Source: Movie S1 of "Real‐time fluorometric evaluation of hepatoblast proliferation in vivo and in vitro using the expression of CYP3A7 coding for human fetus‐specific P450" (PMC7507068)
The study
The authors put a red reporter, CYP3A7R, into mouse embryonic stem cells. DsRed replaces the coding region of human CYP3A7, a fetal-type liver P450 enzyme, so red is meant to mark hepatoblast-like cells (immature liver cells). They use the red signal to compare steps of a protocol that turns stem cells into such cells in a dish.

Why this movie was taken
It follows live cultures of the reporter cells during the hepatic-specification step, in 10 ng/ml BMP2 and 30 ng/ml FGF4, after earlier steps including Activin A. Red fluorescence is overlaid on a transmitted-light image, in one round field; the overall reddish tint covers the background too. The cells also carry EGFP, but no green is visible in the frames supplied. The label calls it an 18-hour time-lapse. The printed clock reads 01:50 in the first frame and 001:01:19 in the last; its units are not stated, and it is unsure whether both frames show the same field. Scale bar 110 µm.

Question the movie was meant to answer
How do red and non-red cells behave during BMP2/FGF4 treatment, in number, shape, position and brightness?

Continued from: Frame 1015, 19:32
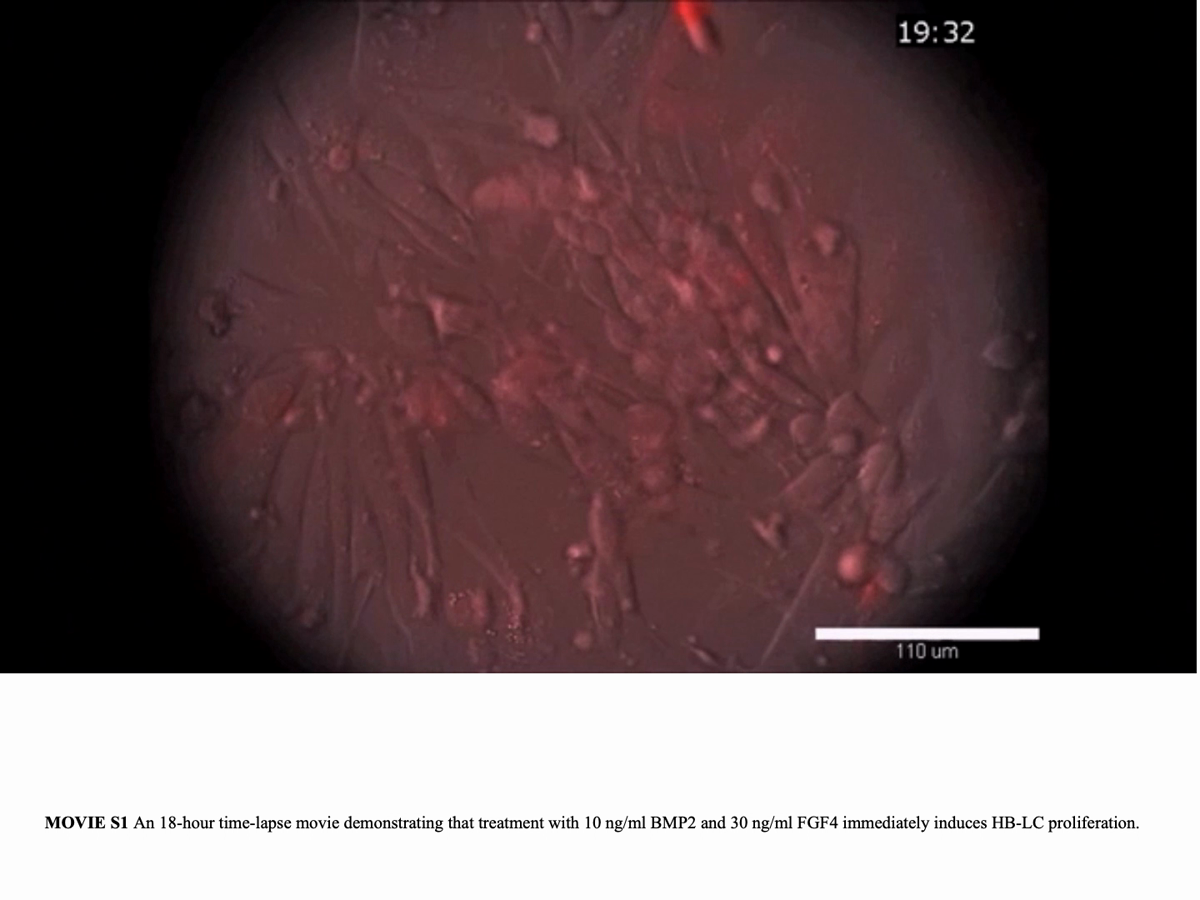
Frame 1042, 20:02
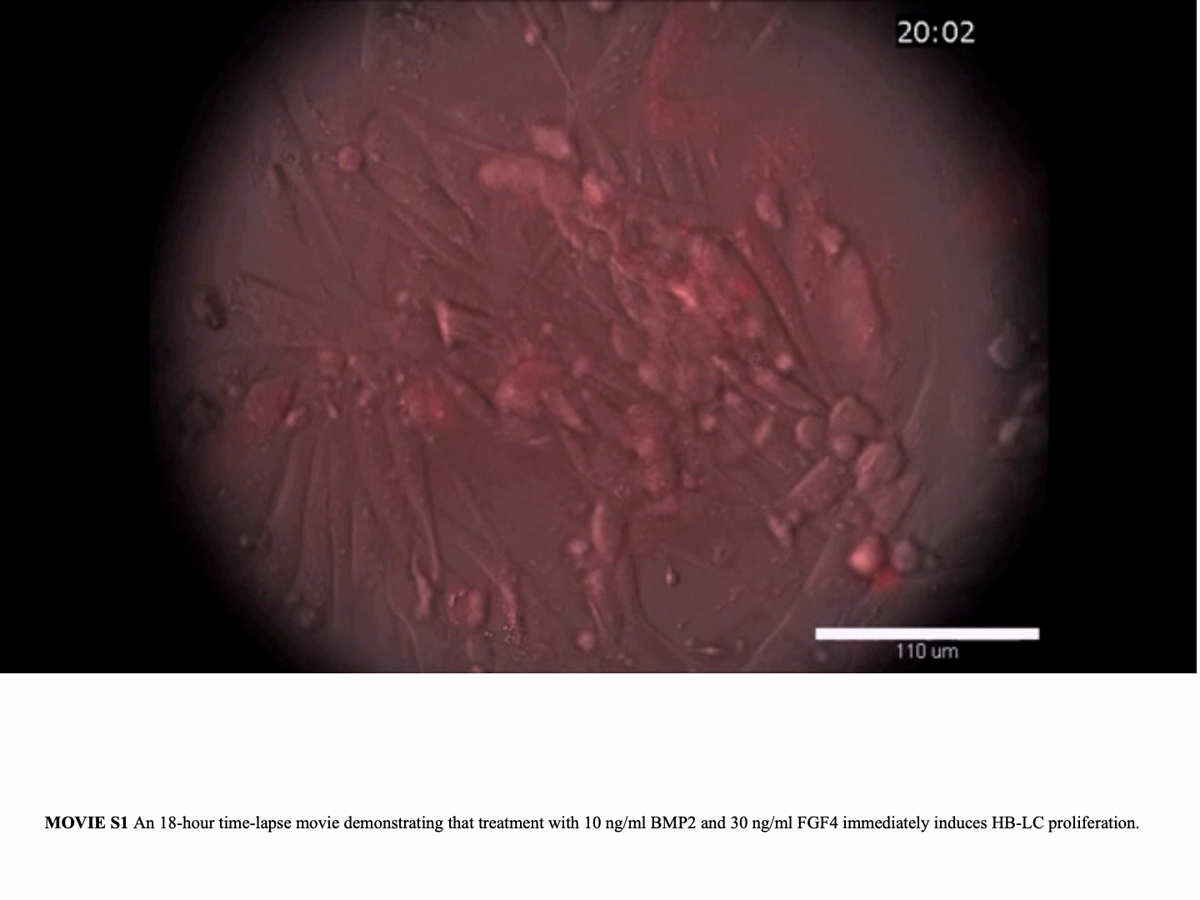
The thin cell beyond the layer, probably the triangular sheet that re-spread by 18:37, is contracting again. Over 30 minutes (clock read as hours:minutes) it pulls its tapered end away from the crowded margin cells and becomes a thicker lens with a smooth convex edge, most clearly after 19:53. Actomyosin probably draws it in as adhesions release there. Mitotic entry is possible, but so is another reversible contraction.

The DsRed-tinged ball at the lower right margin becomes smaller and less smooth by about 19:49, while its greyer neighbour rounds up. They resemble daughters by 20:02, but that neighbour was already there at 19:32 and shows little DsRed, and the ball itself has been round for over ten hours. I wouldn't call this a division.

The strongest DsRed cell finishes leaving the field by 19:49. The small DsRed focus in the central cluster and the labelled cell at the far left persist without clear brightening. Their persistence argues against momentary flicker, but doesn't establish new reporter expression.

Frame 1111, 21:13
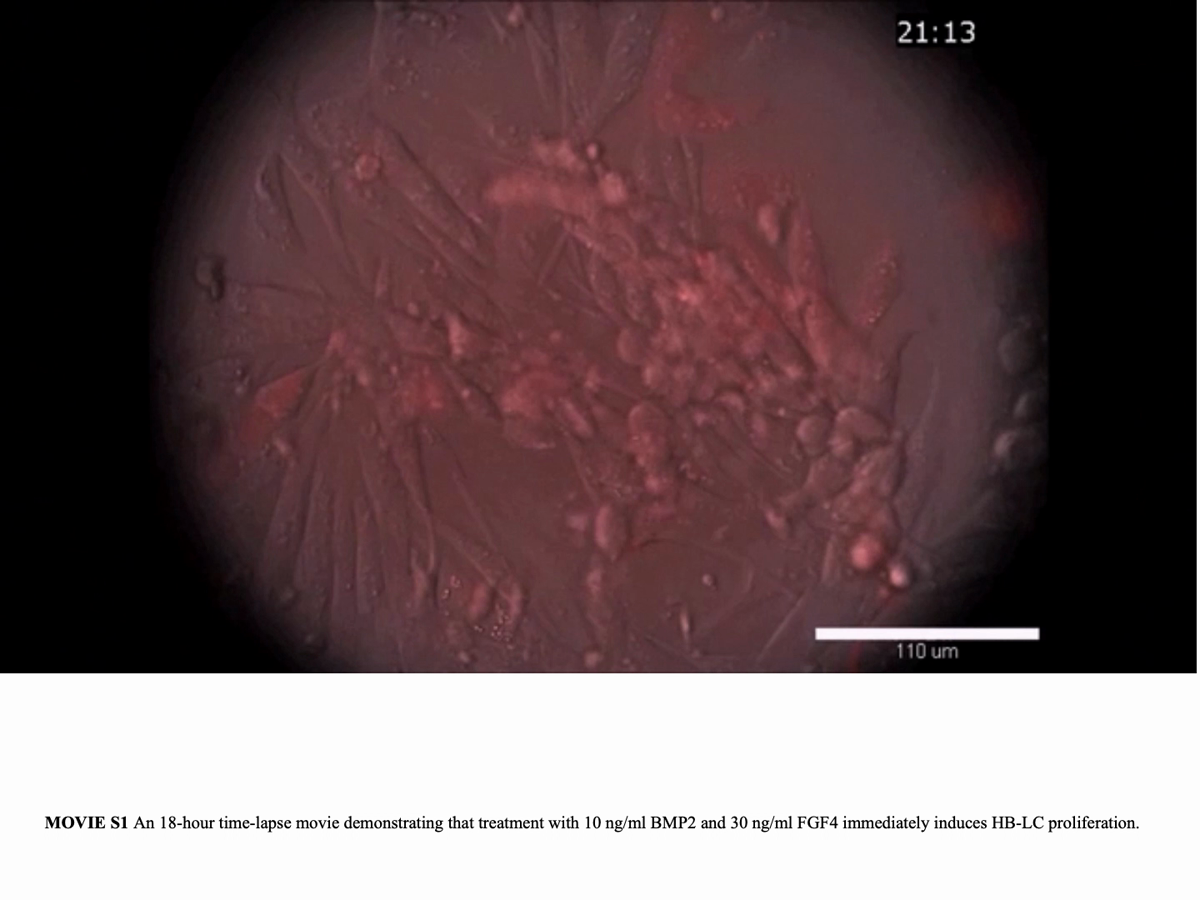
The thin cell beyond the layer is pulling in on one side while extending on another, rather than rounding for mitosis. Its smooth convex edge breaks up from about 20:27, and by 21:13 (clock read as hours:minutes) narrow tapered projections stand where the lens was, its main body lying closer to the layer. Some of these may belong to neighbours, but no ball or furrow appears, so the mitotic entry I allowed at 20:02 now looks unlikely. Local actin protrusion combined with rear contraction would explain this repeated remodelling.

At the lower right margin, crowded round cells become more angular, probably re-adhering. The DsRed-tinged ball stays round, while its greyer neighbour shrinks into a small, compact body. The red patch between them dwindles and by 21:13 lies beneath that neighbour, away from the ball, so it is separate material or another cell.

A dim DsRed cell at the left becomes a sharper triangle from about 20:39, suggesting re-spreading. Signal also strengthens at the far right edge, where a cell entering view is as plausible as new expression. The central focus weakens, further undermining it as new reporter activation.

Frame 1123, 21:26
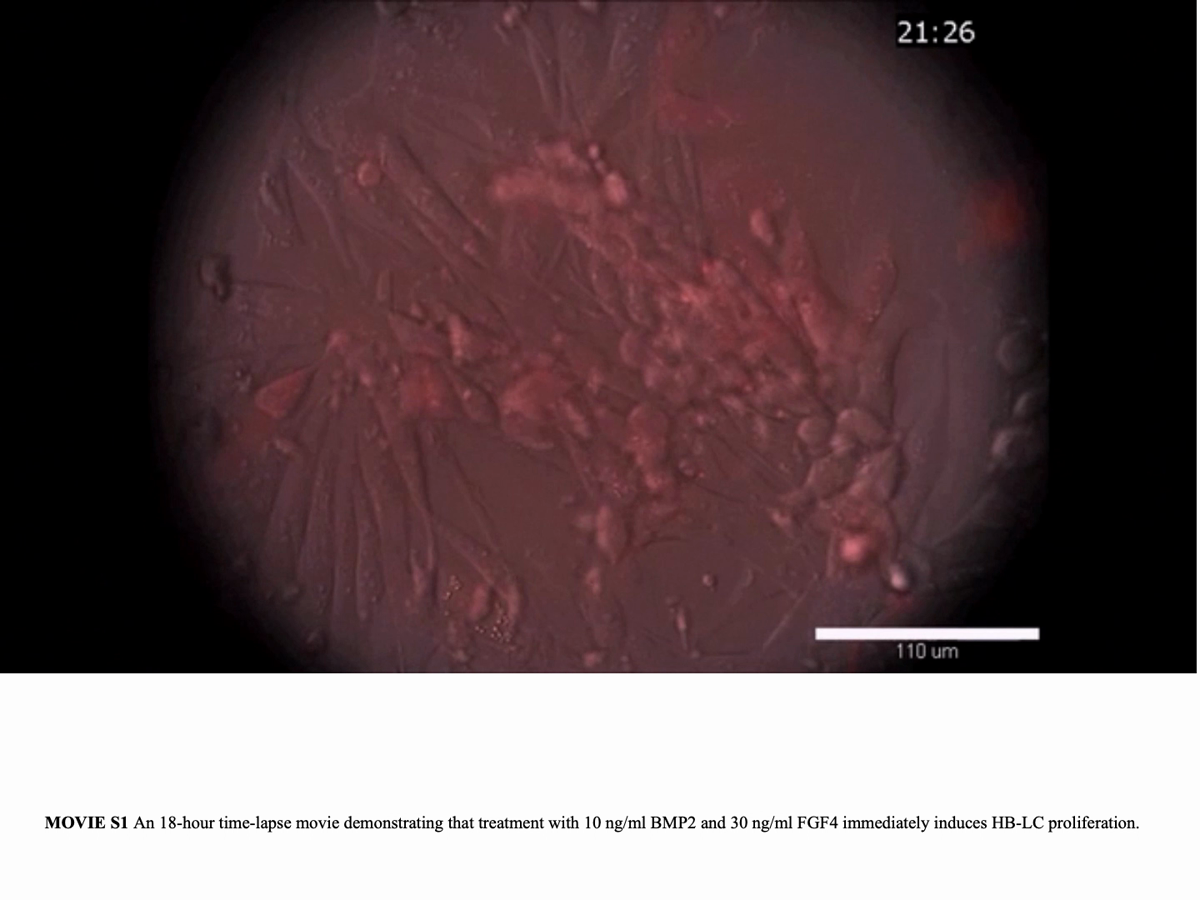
The culture is mostly in a pause: over these 13 minutes (clock read as hours:minutes) no cell clearly divides, and the tapered cells beyond the layer keep their projections without rounding up. This fits the uneven timing of division seen so far, though so short a quiet spell says nothing about the overall rate.

The DsRed-tinged ball at the lower right margin shifts about 5 µm toward the layer, widening the gap from its greyer neighbour. It has been round since about 09:14, some twelve hours, far too long for an ordinary mitosis. Mitotic arrest, poor attachment or slow death are all possible. Crowded cells beside it may be pulling it along.

The dim DsRed triangle at the left stays spread, so its reshaping has lasted. Signal at the far right edge persists but rises and falls between neighbouring moments, so it doesn't show increasing expression. No new DsRed-positive cell is clear.

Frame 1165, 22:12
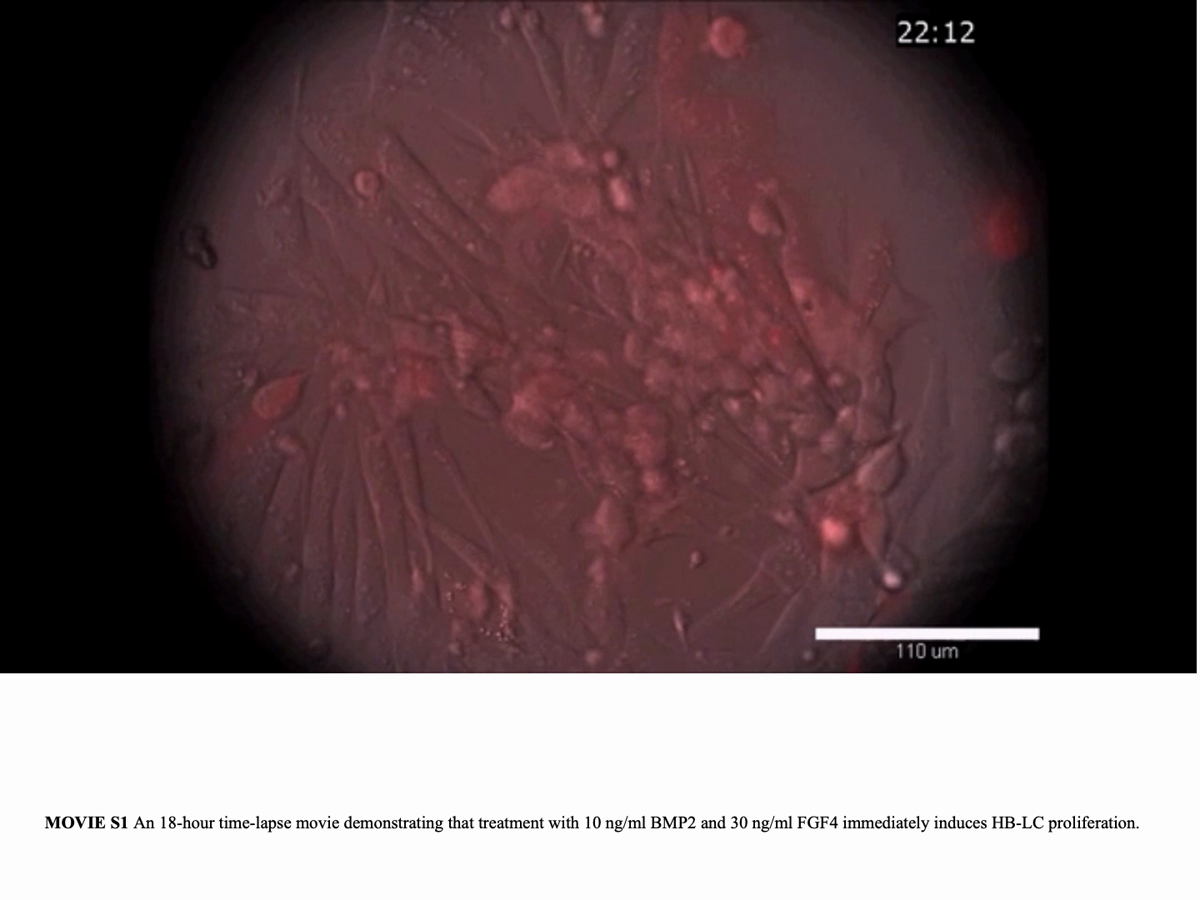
Cells keep remodelling their adhesions, but none clearly divides over these 46 minutes (clock read as hours:minutes). At the layer's lower right margin, the crowded rounded cells lose their smooth outlines, and one becomes a pointed teardrop by 22:12, probably as it re-anchors and pulls against neighbours. The DsRed-tinged ball beside them moves roughly another 14 µm toward the layer while staying rounded, and a spread, granular, weakly labelled cell now borders it. Its continued displacement suggests that this neighbour is pulling it or that it is weakly attached and drifting.

The dim DsRed triangle at the left draws in to a smoother teardrop by about 22:04, so its spreading was temporary.

A round, DsRed-tinged cell about 20 µm wide shows its rim at the field's upper edge by 21:47 and lies further inside by 22:12. It most likely entered from outside, so it adds to the visible count without showing division or new expression. A small bright focus in the central cluster is too small to be confidently called a cell.

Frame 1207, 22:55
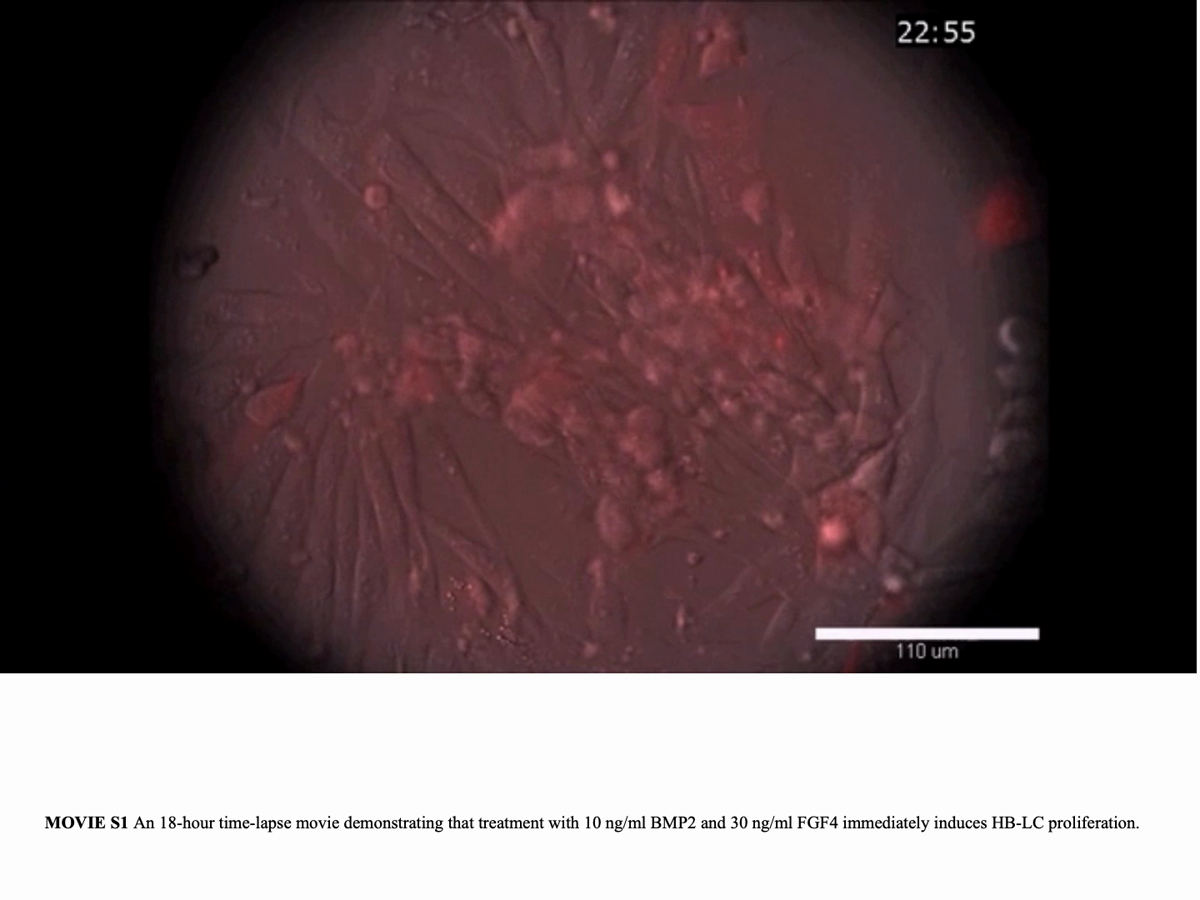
A DsRed-tinged cell at the field's upper edge probably divides, the best candidate yet for a reporter-positive division. The single ball of 22:12 becomes two adjoining rounded bodies around 22:17–22:29, then an angular, flatter mass from about 22:34 (clock read as hours:minutes). This order and speed fit cytokinesis followed by early G1 re-adhesion, so the cell I thought had drifted in may instead have rounded up for mitosis near the edge. Blebbing or a second cell entering view remains possible, because the daughters merge in outline and the signal is weak.

At the lower right margin, the pointed teardrop stretches into a thinner spindle and its crowded neighbours flatten, supporting re-anchoring. The DsRed-tinged ball beside them stays round but stops moving, which argues against free drift. At the left, the dim DsRed teardrop regains a broad, angular edge, so its contraction was reversible too. The central focus stays small, with no convincing new reporter activation.

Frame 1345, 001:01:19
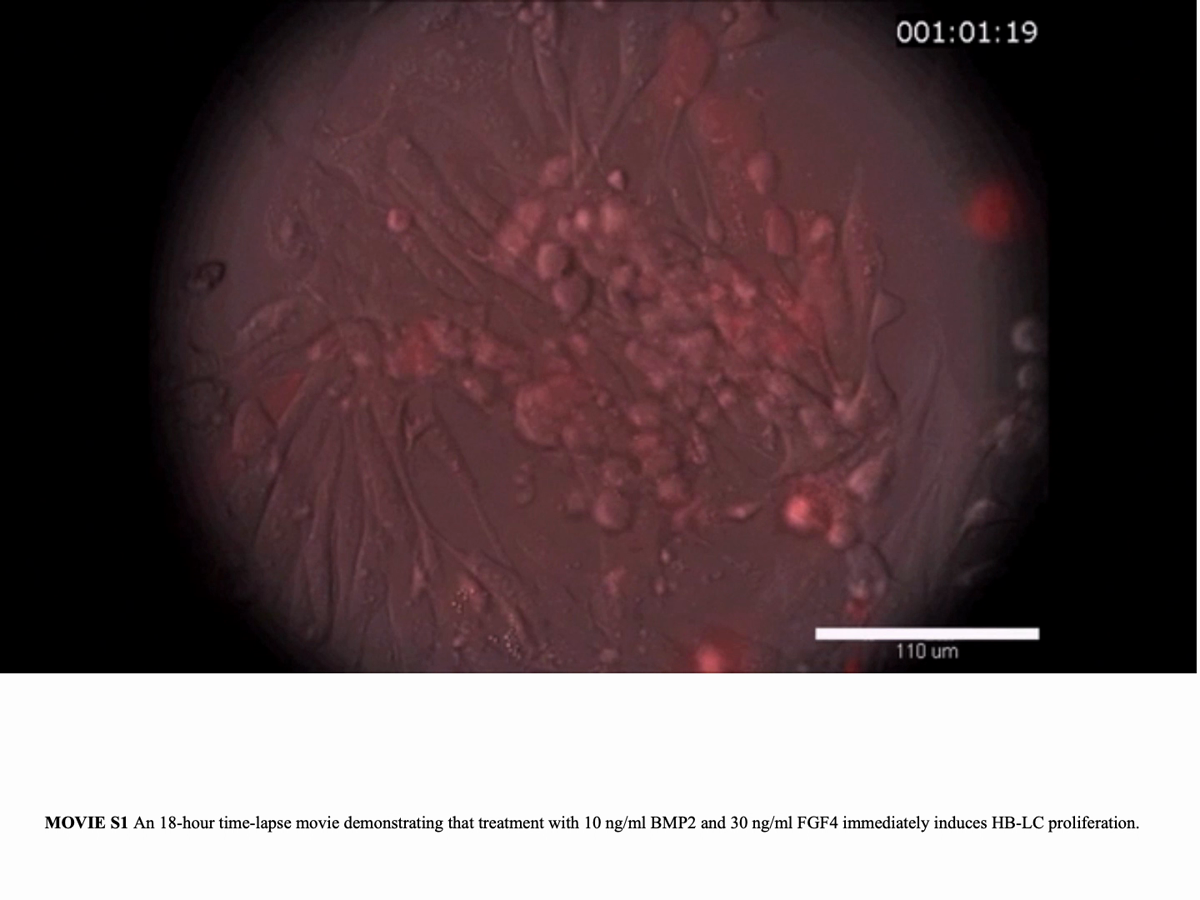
A DsRed-positive cell beside the layer's upper right margin divides, giving clearer evidence than the edge cell at 22:55. It thickens from a flat shape and is a smooth ball about 22 µm wide at 00:32. It lengthens by 00:53, is pinched into two rounded bodies at 00:58, and its daughters are elongating by 01:19. Both daughters carry the signal, as expected when a labelled cell divides, and the re-spreading fits early G1. At the layer's upper left, a cell with no DsRed above its surroundings rounds up by 00:32 and becomes two adjoining cells by 01:19.

The clock rolls from 23:41 to 001:00:07, confirming hours:minutes.

The DsRed-tinged ball at the lower right stays round and moves toward the layer, so ordinary mitosis doesn't explain it. A bright DsRed body enters at the lower edge, and the central focus fades. Division and movement into view can therefore both raise the DsRed-positive count; new activation remains unproven. Without untreated cells, BMP2/FGF4 cannot be credited with causing proliferation.

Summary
In this mixed culture, BMP2 and FGF4 stand in for the embryonic tissues that direct endoderm toward hepatoblasts, and DsRed reports CYP3A7 regulatory activity with a probable lag. At 01:50 few cells rise above the background tint. From about 03:50 to the end, cells let go of the substrate, round up, divide and re-spread at different times; most dividers carry little or no DsRed. Some bleb violently and then flatten again, so blebbing here need not mean death. Other cells contract and re-spread without dividing, so rounding alone is poor evidence of mitosis. The strongest DsRed cell moves about 30 µm inward between 12:34 and 13:46, holds its place with fine arms, then reverses at 18:37 and has left by 19:49 without visibly dividing. Between 12:08 and 001:01:19 the flat layer becomes a thick, crowded cluster, with elongated cells radiating from its left side. Division, inward movement and actomyosin contraction probably all contribute. Weak DsRed becomes more widespread, partly perhaps because cells overlap.

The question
The movie answers the question partly. Non-red cells divide throughout, reshape and crowd together. A weakly DsRed-positive cell divides at 00:53–00:58 and another probably does at 22:17–22:34, while the brightest one migrates instead. More DsRed-positive bodies are visible at 001:01:19 than at 01:50, but entry into the field explains some. One cell at the far left gains signal between 17:34 and 18:29, yet it lies at the dim edge, so none is proven to switch on from negative. Brightness follows cell thickness and focus too closely to measure expression. Continuous tracking shows one field, though cells cross its edge. "Immediately induces" proliferation isn't shown: there is no untreated control, the addition time isn't shown, and the clock spans about 23.5 hours, not 18. In human iPS cells, hepatoblast-like cells made without FGF4 were no less proliferative (PMC6403225), so the control matters.

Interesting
1. The spread layer condenses into a cluster (12:08, 20:02, 001:01:19). This could be epithelial compaction, or simply crowding and contraction. I am confident of the condensation, not its cause. E-cadherin and vimentin staining, blebbistatin and a no-BMP2/FGF4 control would help.

2. The strongest DsRed cell behaves like a mesenchymal cell (12:34–19:49). Embryonic hepatoblasts do migrate out of the liver bud, but the reporter could also be active outside the liver lineage. The migration is clear; the identity is a guess. Tracking such cells, then staining for HNF4A, AFP and mesenchymal markers, would test it.

3. Some cells stay round for hours, including a DsRed-tinged ball from about 09:14 to the end, some 16 hours. Mitotic arrest, poor adhesion or slow death, perhaps from imaging light, are possible. I am confident this isn't normal mitosis. An H2B label, annexin V and a lower light dose would separate these.

